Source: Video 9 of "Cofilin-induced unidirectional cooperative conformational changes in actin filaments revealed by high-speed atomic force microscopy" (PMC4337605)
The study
The authors use high-speed atomic force microscopy (HS-AFM) to film purified actin filaments on a lipid bilayer over mica, and test how binding of the actin-binding protein cofilin affects filament structure and integrity.

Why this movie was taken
To give a more general view than a few single examples. Ten sequences from different experiments are joined end to end; a number (1–10) appears in the first 10 frames of each, so jumps between numbers are cuts. Rabbit skeletal actin and His-tagged human cofilin. Sequences 1–6: 1 mM ATP; 7–8: 1 mM ADP; 9–10: 1 mM ATP + 10 mM phosphate. Cofilin 75 nM, except 300 nM (9) and 150 nM (10). No fluorescence: brightness is height, 0–12 nm. Arrowheads are the authors' annotations: white, cofilin clusters; other colours, sites of interest classed by position: red, within a cluster; blue, bare half helix next to a cluster; green, bare filament farther away. Frame interval and field size are not stated for this movie.

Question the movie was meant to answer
Do filaments stay intact in the presence of cofilin, and if anything changes, where relative to the cofilin clusters?

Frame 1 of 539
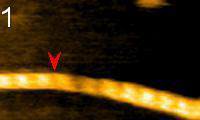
Actin subunits have assembled into a two-stranded helical filament, and cofilin is binding along its sides. As the two strands twist around each other, their crossovers rise once per half helix (about 36 nm in bare actin), giving the row of height peaks seen here. Other work shows that cofilin binds cooperatively, prefers ADP-actin over ADP-Pi-actin, and overtwists the filament, so decorated stretches stand taller and have half helices about a quarter shorter (PMC11296705). Cells use cofilin to dismantle old filaments and recycle their subunits. The experiment asks whether filaments survive this binding and, if they break, whether they do so inside a cluster, at its edge or in bare actin. Changing the nucleotide and adding phosphate vary how readily cofilin can bind.

In this first sequence (1 mM ATP, 75 nM cofilin), the filament is still continuous across the field. It is already uneven: tall peaks at both ends of the visible segment probably mark cofilin-rich stretches, with a lower, probably less decorated stretch between them. The authors' arrowhead classes its site as within a cluster; it sits on filament of intermediate height, just past the tallest peaks and a little less than one half helix before the low stretch begins. No gap is visible there yet, and height alone cannot count the bound cofilin.

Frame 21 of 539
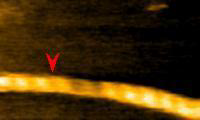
The filament holds together over this interval: it stays continuous through both tall stretches and the lower stretch between them, so cofilin binding alone has not yet broken it. Neither cluster grows into the low stretch, whose two borders stay where they were while peak heights merely flicker from scan to scan. Bound cofilin favours binding at neighbouring sites, so either binding and release are balanced at these edges or the interval is too short to show growth.

The low stretch spans nearly two of the peak spacings seen in the tall regions and holds one faint crossover of its own, so it is probably about two bare half helices caught between two clusters. The marked site lies on intermediate-height filament at the end of the first cluster, consistent with the authors' within-cluster class. Subunit contacts there could be weakening, but no gap shows this.

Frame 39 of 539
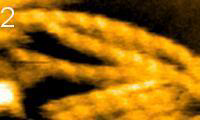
Cofilin has severed the first filament inside a cluster, not at its border. Shortly after the last note the filament swung sideways as one piece, with its marked half helices still joined, and in the next scan it parted at the arrowhead. The surviving piece ends in one decorated half helix, followed by the lower, bare stretch and the second cluster, so the bare actin itself did not give way. Because the swing came first, sideways motion on the bilayer probably loaded contacts already loosened by cofilin; tip force could have driven both the swing and the break. The other piece left the field within one scan; whether it drifted off or came apart is not visible. The new end then held its position without visible shortening, so this is a local loss of subunit contacts rather than depolymerization from the end.

Sequence 2 (same conditions) begins with several crowded, partly merging filaments; no new break is evident.

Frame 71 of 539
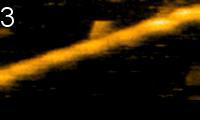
Cofilin has severed a second filament inside a cluster, repeating the outcome of sequence 1. The outermost filament was smoothly curved, with the authors marking a run of about five decorated half helices on it. Its decorated arm then straightened, leaving a sharp bend at the marked site, and soon afterwards the two pieces had parted. Their ends briefly lay side by side before the decorated arm swung out of view. One marked half helix stayed at the tip of the remaining piece, so cofilin-bound actin lay on both sides of the break. Curvature was probably straining contacts already loosened by cofilin, and severing released that strain as a spring-like straightening; tip force may have helped. The neighbouring filament later shows a free end, but crowding leaves open whether it broke or was simply uncovered.

Sequence 3 (same conditions) opens with one intact filament. It is mostly low, with two tall peaks at one end of the visible stretch that probably mark a small cofilin cluster.

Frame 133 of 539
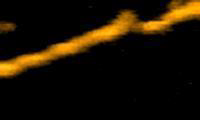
Sequence 3 shows cofilin clusters are not the only places where filaments fail: this filament has severed in bare actin, away from the marked cluster. It stayed whole while the cluster's tall peaks persisted, then parted abruptly at the authors' "farther away" site. The gap is more than one bare peak spacing from the cluster's marked peak. Before the break, a slight bulge sat on the filament's side near that spot, perhaps a lattice defect or a few cofilins too sparse to form a visible cluster. Cofilin's overtwist may also have strained actin beyond the cluster, but spontaneous or tip-induced breakage could explain this single event.

The new ends then shifted out of line and one turned outward, so they are free to move, but neither piece clearly shortened. Low material lies between them at the end, without convincing rejoining. The cluster's peaks also look lower after severing; cofilin may have detached, though the height baseline shifted later too.

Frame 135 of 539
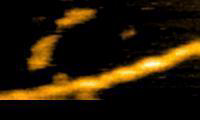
Severing in sequence 3 has left the ends loose. In the last scan of that field, the low material between the two ends has nearly vanished, which argues against rejoining. The shorter piece's end breaks into streaks, as expected if it moves on the bilayer while the tip crosses it. A small low object appears as streaks beside the other piece, perhaps a loose oligomer passing under the tip, but its origin is not visible.

The next image is a different field, so its continuous filament is not a healed one. No new sequence number opens it, so it probably still belongs to sequence 3 (1 mM ATP, 75 nM cofilin); the image is cut off at one edge. This filament has a taller stretch with closer-spaced crossovers than its lower part, consistent with a cofilin cluster beside sparsely decorated actin. Short low pieces nearby could be actin fragments, but no break producing them was recorded.

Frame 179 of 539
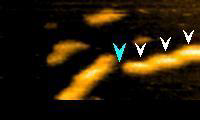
The filament has severed just outside its cofilin cluster, in what the authors class as the neighbouring bare half helix. It stayed continuous for most of the interval, then stepped sideways and bent sharply at that site. In one scan the two pieces lay clearly apart; in the next two their ends were back in line, and then a gap reopened with the pieces at a steep angle. The ends had probably only slid together without rejoining firmly. The crossovers flanking the site were spaced about 40% wider than the cluster's peaks before the break, as expected where bare actin meets overtwisted, cofilin-bound actin. Subunits at this junction must join two different twists, and probably two stiffnesses, so strain likely concentrates there, as modelling of such boundaries also suggests (PMC7961102); tip force may have finished the break.

The cluster's three marked half helices survive intact beside the gap. One tall peak on the other piece may carry some cofilin, so "bare" rests on the authors' marking.

Three sites have now failed: within clusters, beside one and farther away. The low pieces nearby touch and part repeatedly without lasting joining.

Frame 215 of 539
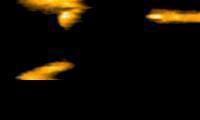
Sequence 4 (1 mM ATP, 75 nM cofilin) adds a second break at a "farther away" site, this time in a filament carrying very little visible cofilin. The gently curved filament stayed whole for most of the interval, with only one slightly taller half helix marked as a cluster, then parted abruptly nearby. The cluster's peak is modest, so the "farther" class rests mainly on the authors' marking. The two pieces swung apart while the adjacent protein mass stayed put, so the filament itself moved, probably releasing bending strain. Sparse cofilin below the height contrast may have weakened the site; spontaneous or tip-induced breakage could also explain it.

The piece that bore the cluster then lost about half its visible length over a few scans. It probably slid out of the scanned area or broke again; subunit loss from its end is possible but not shown. The other piece lies straight; its tip looks tall only in the last scan, so this may be a flicker or slight lifting rather than new cofilin.

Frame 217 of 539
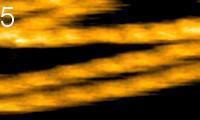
Sequence 5 (1 mM ATP, 75 nM cofilin) starts with a new set of filaments, none of which breaks across its first two scans. Cofilin appears to be distributed unevenly among them. The two lower filaments run side by side with modest, evenly spaced crossovers, as expected for largely bare actin. Their upper neighbour has taller peaks toward both ends of its visible stretch, set roughly a fifth closer together than the crossovers of the lower pair. That combination of extra height and tighter twist suggests two cofilin clusters flanking a lower, probably sparsely decorated stretch.

All three filaments share the same cofilin solution, so the difference fits cooperative binding: once a few cofilins bind, they favour more beside them, while neighbouring filaments stay mostly bare. Filament age or nucleotide state could also contribute. No arrowheads mark clusters yet, so this reading is provisional. The small common shift between scans is drift, and the crowded protein above is too merged to assign.

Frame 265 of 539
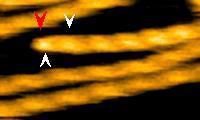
Cofilin has severed a third filament inside a cluster, this time the tall upper one in sequence 5, while its two low neighbours stay intact in the same solution. The filament was continuous at first but bowed until its middle met the neighbouring filament, then stepped sideways at the authors' within-cluster site, with marked half helices on both sides. Bending may therefore have loaded the site before it failed. The two ends sat out of line for a while before the other piece disappeared; it may have slid away or joined the filaments above. Lateral contacts or the bilayer probably held it in place after the break.

The remaining piece keeps a tall decorated half helix at its tip and does not visibly shorten, again favouring internal severing over end depolymerization. The tip became taller after the break; it may have gained cofilin or lifted slightly.

The decoration is not uniform. Farther along, four tall peaks stay closely spaced, but a lower interval, before the break as wide as the neighbours' crossovers, separates them from the half helices beside the break. This fits two clusters around a sparser stretch, so a twist mismatch near the broken cluster's edge remains possible even though the authors place the break inside it; tip force remains possible too.

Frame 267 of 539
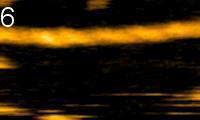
Sequence 6 (1 mM ATP, 75 nM cofilin) opens with one filament that stays continuous across both scans, so no severing has occurred yet. It is mostly low, with crossovers spaced as expected for largely bare actin. Toward one end of its visible stretch, a taller peak and its neighbour sit closer together than the rest, probably marking a small cofilin cluster. The peak keeps its place in the filament once the shared drift is allowed for. It looks taller in the second scan, but two scans cannot separate cofilin binding from height flicker, and no arrowheads mark a cluster yet.

Nearby protein behaves differently: an oblique piece breaks up into streaks and short segments between scans, as expected for actin held loosely on the bilayer and moving while the tip crosses it. These pieces could be fragments or the ends of mobile filaments; no break producing them is visible. The main filament images cleanly, so it is probably held more firmly.

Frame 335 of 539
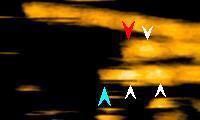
Cofilin has severed the sequence 6 filament inside its cluster and two more filaments in sequence 7 (1 mM ADP). In sequence 6 the filament bowed while its two marked half helices stayed joined. A low notch flickered between them for several scans and became a kinked seam at the outer edge of the second marked half helix. The filament then parted completely, and the far piece drew back while the piece carrying the marked site kept its end without visible shortening. This break was therefore gradual: contacts weakened first and separation followed.

In sequence 7 the upper filament gained a free end first, at a place the authors do not mark; breakage or sliding could explain it. The lower filament then lost its arm at the bare half helix adjoining its cluster, while both marked half helices survived. An oblique piece had touched that site, so contact or tip force may have contributed. The middle filament failed last. Its outer arm had smeared into streaks on and off, suggesting it was loosely held, but lay whole again in the scan before it vanished, leaving an end at the within-cluster site beside a tall half helix.

These breaks show that severing does not require added ATP. Low scraps remain, but their origin is unclear.

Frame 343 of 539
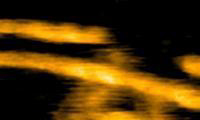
The severed filaments of sequence 7 (1 mM ADP) keep their new ends without shortening. The lower filament's tip stays about the same distance from its two decorated half helices, so the ends show no visible subunit loss or regrowth over these few scans. The middle filament's end briefly thins to a streak and then recovers its width, more like a mobile end displaced as the tip crosses it than cofilin or subunits leaving.

The scanned area then shifts along the filaments. The two broken ends keep their spacing, so the upper filament's free end has passed out of view rather than healed. Newly exposed stretches of the upper and lower filaments carry more tall half helices, probably further cofilin clusters.

The current image is a cut to another field. No new number opens it, so it probably still belongs to sequence 7 and its ADP conditions. One filament runs continuously through two tall, closely spaced peaks, a likely small cluster. A neighbour ends in a smear opposite another free end; they may be halves of one filament, but no break was recorded.

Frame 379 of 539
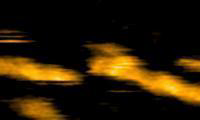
Cofilin has severed another filament within a small cluster, at the site the authors mark between two decorated half helices. The filament stayed continuous while its two tall peaks persisted, then failed abruptly: the two sides stepped out of line, and their ends lay against each other for several scans before a clear gap opened. During that time the longer arm thinned to bands, as expected if a now loosely held piece moved while the tip crossed it. A tall peak lay close to each new end, so the decorated half helices survived and the contacts between them failed. The other end broadened, probably wobbling or merging with the low protein beside it. No number has opened this field, so it is probably still sequence 7, in ADP.

An oblique piece had touched the cluster but had pulled away before the break; tip force remains possible. The neighbour's free end had already retreated by well over one half helix in a sudden step, too abrupt for steady subunit loss, so it probably slid or broke. It later dissolved into streaks, and the facing end never rejoined it.

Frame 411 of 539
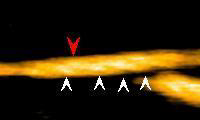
Cofilin has built a longer cluster in sequence 8 (1 mM ADP), and the filament carrying it has not yet severed. Four marked half helices form a tall stretch that drops to lower, probably sparsely decorated actin at both ends, with no clear growth of the cluster beyond flicker and drift.

The authors' within-cluster site lies between the first two marked half helices. Their marks stand farther apart there than elsewhere, but the height peaks themselves are only slightly wider there on average, and single scans vary by more than that difference. The helix therefore appears tightly twisted through the whole cluster. Partial decoration at the marked site remains possible, but neither crossover spacing nor a notch shows it.

A second filament's tall, probably decorated end swings toward the far end of the cluster while the main filament holds still, so this is real movement rather than drift. It nearly touches the cluster, but well away from the marked site.

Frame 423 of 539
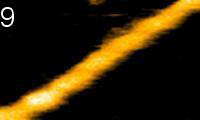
Cofilin has severed the sequence 8 filament inside its cluster, between the first two marked half helices. The break was abrupt: a thin trace still spans the gap along the filament's lower edge, probably because it parted while the tip was crossing it. Crossover spacing had shown no clear irregularity at this site, so the failure points to loosened contacts, or unresolved gaps in decoration, within the cluster rather than to a visible twist mismatch. One marked half helix survives near each new end. The farther piece now stands tall where low filament lay before, so it probably slid back by about three half helices, carrying decorated actin with it, rather than losing that length. The neighbour's end stayed near the cluster, away from the break, so direct contact there is unlikely. Both pieces later largely left view, probably displaced rather than disassembled.

Sequence 9 (ATP + 10 mM phosphate, 300 nM cofilin) opens with an intact filament. Other work shows that phosphate favours ADP-Pi-actin, which binds cofilin poorly; the higher dose probably compensates. One tall peak suggests a small cluster, still unmarked; the crossover beside it is lower and spaced much like those of the bare stretch.

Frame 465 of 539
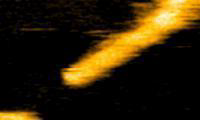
Cofilin has severed the sequence 9 filament beside its cluster, so 10 mM phosphate did not prevent severing at this higher cofilin dose. The filament stayed continuous while its one marked tall half helix persisted, then parted abruptly at the site the authors class as the adjacent bare half helix. The crossover next to the tall peak is lower and lies about as far away as the other bare crossovers do from one another, which supports the "bare" class, although height could miss a few cofilins there. Strain where the helix changes twist is a plausible cause; tip force remains possible.

The cluster-bearing piece kept a tall end just after the break, then slipped mostly out of view while the other piece stayed in line. The gap widened as the ends moved apart, with no steady subunit loss evident. A peak well back from the new end looks taller in the last scan, perhaps from cofilin binding, but one scan cannot exclude height flicker.

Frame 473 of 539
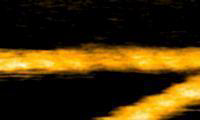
The severed sequence 9 piece stays intact along its length but its new end is mobile. The end thins to a narrow tip, widens again and, in one scan, shows a sideways-offset, tall tip that is gone in the next. The end may have bent, or briefly met a loose piece, but I see no steady shortening. The peak I suggested might be gaining cofilin is not reliably taller in later scans, so height flicker now seems likelier. Another filament's end enters nearby without joining it, as the scanned area shifts; no break producing that end was recorded.

The current field is a cut. No new number opens it, so it probably still belongs to sequence 9 (ATP + phosphate, 300 nM cofilin). Its main filament runs unbroken past a lower middle stretch. The tallest peaks at one end suggest a cofilin cluster beside sparser actin, and the oblique filament's tall, close peaks suggest decoration too. Both assignments are provisional because the authors have not yet marked any clusters.

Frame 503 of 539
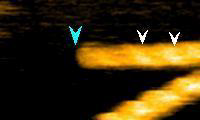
Cofilin has severed another filament beside a cluster, probably still in sequence 9's ATP plus phosphate at 300 nM cofilin. The authors now mark decorated half helices on both sides of the lower middle, three and two, so my single cluster beside sparser actin becomes two clusters flanking a short bare stretch. The filament stayed straight and continuous for most of the interval, then the three-peak arm swung out of view for one scan and came back bent at the marked adjacent site, still joined. It parted there a few scans later and left view.

The low stretch remains attached to the two-peak cluster, and its end lies about where the lost cluster's last peak had been, so the break lay at or close to that cluster's edge. Crossovers across the low stretch were only about 15% wider than those in the clusters, less than the third expected for ordinary bare actin. Some overtwist may therefore spread into it; shortened bare half helices beside clusters are known from other work (PMC11296705). Strain from mismatched twist and stiffness probably concentrated there; the swing, perhaps driven by loose attachment or tip force, may have finished it. The intact oblique filament has close, tall peaks throughout its visible length, as expected for continuous decoration without such boundaries, but it also underwent no comparable bend.

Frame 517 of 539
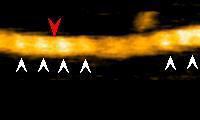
The sequence 10 filament (ATP + phosphate, 150 nM cofilin) carries two cofilin clusters and has not severed, despite the authors' within-cluster mark. Its four-peak cluster and two-peak cluster flank lower, probably sparsely decorated actin. Peaks in both clusters are almost equally spaced. The interval between the clusters would fit about three half helices of bare length, if cofilin shortens each by about a quarter. The marked site lies between the second and third peaks of the longer cluster, where the spacing is no wider than elsewhere, so no twist mismatch is evident there. Neither cluster clearly grows beyond height flicker.

A short, low piece stays beside one spot on the low stretch, near the two-peak cluster, in contact through most scans and just clear of it in the last, without visibly damaging the filament. Such persistence suggests a weak side attachment rather than a passing collision; it could be an actin fragment, but its origin was not recorded.

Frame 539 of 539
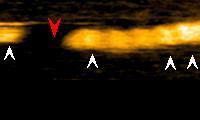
Cofilin has severed the sequence 10 filament inside its four-peak cluster, so within-cluster breaks also occur with 10 mM phosphate. The break was abrupt, with no notch beforehand. The cluster's peaks looked flatter shortly before, but so did the other cluster's, so this need not mean cofilin release. Because peak spacing at the site had been even, severing needs no visible twist mismatch; unresolved gaps in decoration could still have weakened it, and tip force may have helped.

The piece with the two-peak cluster stays anchored. Its new end first lay at the break site with the third peak still beside it, then receded by about half a half helix within two or three scans as that peak was lost, and afterwards held still. A few subunits at the exposed end have probably come off, or their tip became too mobile to scan; no steady shortening follows. The other piece retreats and streaks, as a loose, mobile end would.

Across these selected examples, filaments break within clusters, beside them and, less often, farther away; the movie cannot give rates.

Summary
Actin subunits form a two-stranded helix that cofilin decorates in patches. Taller, more closely spaced crossovers report these clusters, consistent with cofilin's known cooperative binding and overtwisting. Times are frame numbers because the frame interval is not given. Fields without a number of their own are assigned to the sequence they follow.

With ATP and 75 nM cofilin, filaments parted within clusters in sequences 1 (frame 26), 2 (by 58), 5 (241–242) and 6 (304, after a low seam had formed). Sequence 3 broke in distant bare actin (about 105), and its second field broke beside a cluster (175–178). Sequence 4 broke farther away (208). In ADP, sequence 7 broke beside a cluster (333–334), within one (335) and, in its second field, within another (370); sequence 8 broke within its cluster (413). With ATP plus phosphate, sequence 9 broke twice beside clusters (450 and 500), and sequence 10 within one (525). Most breaks were abrupt, and surviving pieces often kept decorated half helices.

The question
No, many filaments do not stay intact. Using the authors' site classes, I saw eight clear breaks within clusters (frames 26, 58, 242, 304, 335, 370, 413, 525), four at the neighbouring bare half helix (178, 334, 450, 500) and two farther away (105, 208). One further free end in sequence 7 (329) was unmarked. Severing therefore occurs mostly in or next to clusters here, but is not confined to cluster edges.

The movie clearly shows breakage and its varied positions, but answers the question of preference only partly. Examples were selected, bare and decorated lengths were not counted, and height misses sparse cofilin. This movie has no cofilin-free control. In the study's separate cofilin-free recording, even curved filaments stayed whole in the scans I sampled, which makes imaging alone an unlikely general cause but cannot exclude it for a single break.

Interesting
1. Filaments broke inside clusters where crossover spacing was even (sequence 10) or only slightly and unreliably wider (sequence 8). In the study's companion recording, filaments fully decorated at 1 µM cofilin are labelled as showing no severing. Clusters at lower doses may therefore hide gaps in decoration, giving internal boundaries that height cannot resolve. The even spacing is fairly clear; the cause is speculative. Test by combining HS-AFM with single-molecule fluorescent cofilin, and by comparing saturating with partial decoration.

2. New ends generally persisted without steady shortening (frames 26–34, 335–342), so severing and end disassembly may be separable steps. One exception was brief: the sequence 10 end receded by about half a half helix just after severing (525–528), then held. Confidence is moderate, because observation was short and ends moved. Test with polarity-marked filaments followed longer, with and without disassembly factors.

3. Swinging, bowing or sharp bending came before several breaks (frames 25, 55–57, 174, 230–241, 495–499). Stored or applied strain may complete failure where cofilin changes twist or stiffness. The movements are clear, but cause and effect are not. Test by varying curvature, surface attachment and tip force, with cofilin-free controls, and by checking unscanned filaments with TIRF.

